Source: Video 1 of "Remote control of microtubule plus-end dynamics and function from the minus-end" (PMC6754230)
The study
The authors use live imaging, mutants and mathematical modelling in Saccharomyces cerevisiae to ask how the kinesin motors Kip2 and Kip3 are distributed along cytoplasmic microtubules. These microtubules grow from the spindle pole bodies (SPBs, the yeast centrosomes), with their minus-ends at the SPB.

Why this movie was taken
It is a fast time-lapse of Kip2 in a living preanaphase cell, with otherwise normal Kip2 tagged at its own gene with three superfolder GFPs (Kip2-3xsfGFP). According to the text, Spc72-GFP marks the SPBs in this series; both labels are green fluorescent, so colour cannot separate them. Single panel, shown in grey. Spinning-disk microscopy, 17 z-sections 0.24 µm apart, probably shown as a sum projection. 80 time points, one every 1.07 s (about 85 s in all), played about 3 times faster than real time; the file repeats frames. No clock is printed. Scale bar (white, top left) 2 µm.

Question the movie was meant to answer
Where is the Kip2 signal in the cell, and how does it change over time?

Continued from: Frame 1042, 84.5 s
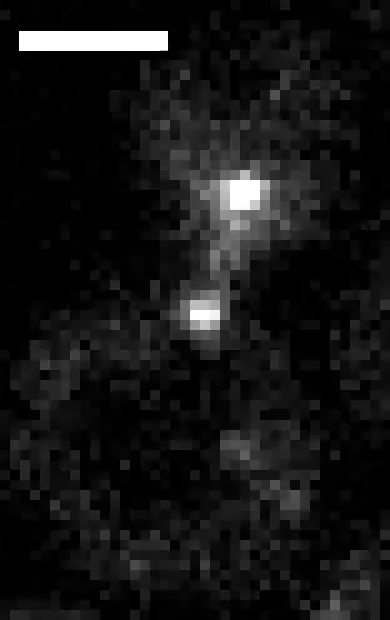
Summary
Kip2 is a kinesin that walks toward microtubule plus-ends. In this cell it probably supplies a plus-end pool on the bud-directed microtubule by repeated runs from the SPB. The pool persists throughout. Motors extend slowly from the SPB along the lattice at 16-23 s. The clearest group leaves the SPB side at about 32 s and reaches the tip by 39 s, at nearly 7 µm/min, and a weaker, longer stream clears from the SPB side at 42-47 s. Later traffic mostly overlaps or stalls near the SPB.

The microtubule lengthens from about 1.4 to 2.2 µm by 60-70 s, fastest at 2-2.5 µm/min between 47 and 60 s, then falls to about 1.7 µm at the end, probably through some depolymerisation as well as tilt. It often pivots near the neck. Its SPB swings sideways at 57-60 s, jumps budward at 71-72.6 s, then partly slips back. Projected SPB separation falls from about 1.85 to 1.2 µm by 58 s and recovers to 1.9 µm, without clear anaphase. The mother microtubule stays near 0.7-1.1 µm, with weaker Kip2 whose bulk shifts outward between about 20 and 30 s.

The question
The movie answers this partly. Kip2 signal is strongest at the plus-end of the bud-directed microtubule in nearly every frame, weaker and changing along its lattice, and faint on the mother microtubule and in the cytoplasm. Lattice signal moves mainly from SPB to plus-end, best shown at 32-39 s and supported by 16-23 s and 42-47 s; the pace matches the 6.7 ± 2.3 µm/min measured for Kip2 speckles in other work (PMC10130750). Sparse lattice at 0 s and fuller lattice at 31-36 s show that occupancy changes.

Spc72 shares the label, so Kip2 at the SPB cannot be measured, although the SPB focus shrinking as groups leave suggests some is there. Overlapping motors leave local lattice binding possible, the saturated tip hides gain or loss, and bleaching dims the later frames, so weaker late lattice signal need not mean less Kip2.

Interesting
1. Kip2 seems to leave the SPB in bursts, which could mean that loading there is gated or that motors cluster. I am moderately sure of uneven traffic, but not of its cause, because few motors loading at random would also look bursty. Kymographs from many cells, compared with random-loading simulations and with Spc72 in another colour, would test this. The authors' companion movie of Kip2-S63A, described as accumulating along the shaft, suggests that this residue could be one place to look.

2. The tip pool persists while microtubule length is steady, rising or falling. Kip2 accumulation alone may therefore not set the moment of growth; Kip3 or other tip proteins could. Confidence is low to moderate, because tilt distorts projected length. Three-dimensional length tracking with unsaturated Kip2 and labelled tubulin, with and without Kip3, would help.

3. The bud-side SPB jumps budward at 71-72.6 s and partly returns. About 0.4 µm in one second is faster than single dynein motors walk in vitro (0.13 µm/s, PMC5732302), so a Kar9-myosin pull, released strain or tilting deserve as much weight as dynein; similar rapid steps and retractions are known in wild-type cells (PMC3983083). Confidence in the motion is high, in the cause low. Three-dimensional SPB tracking with labelled Kar9, dynein and cortex, repeated in kar9 and dynein mutants, would separate these.

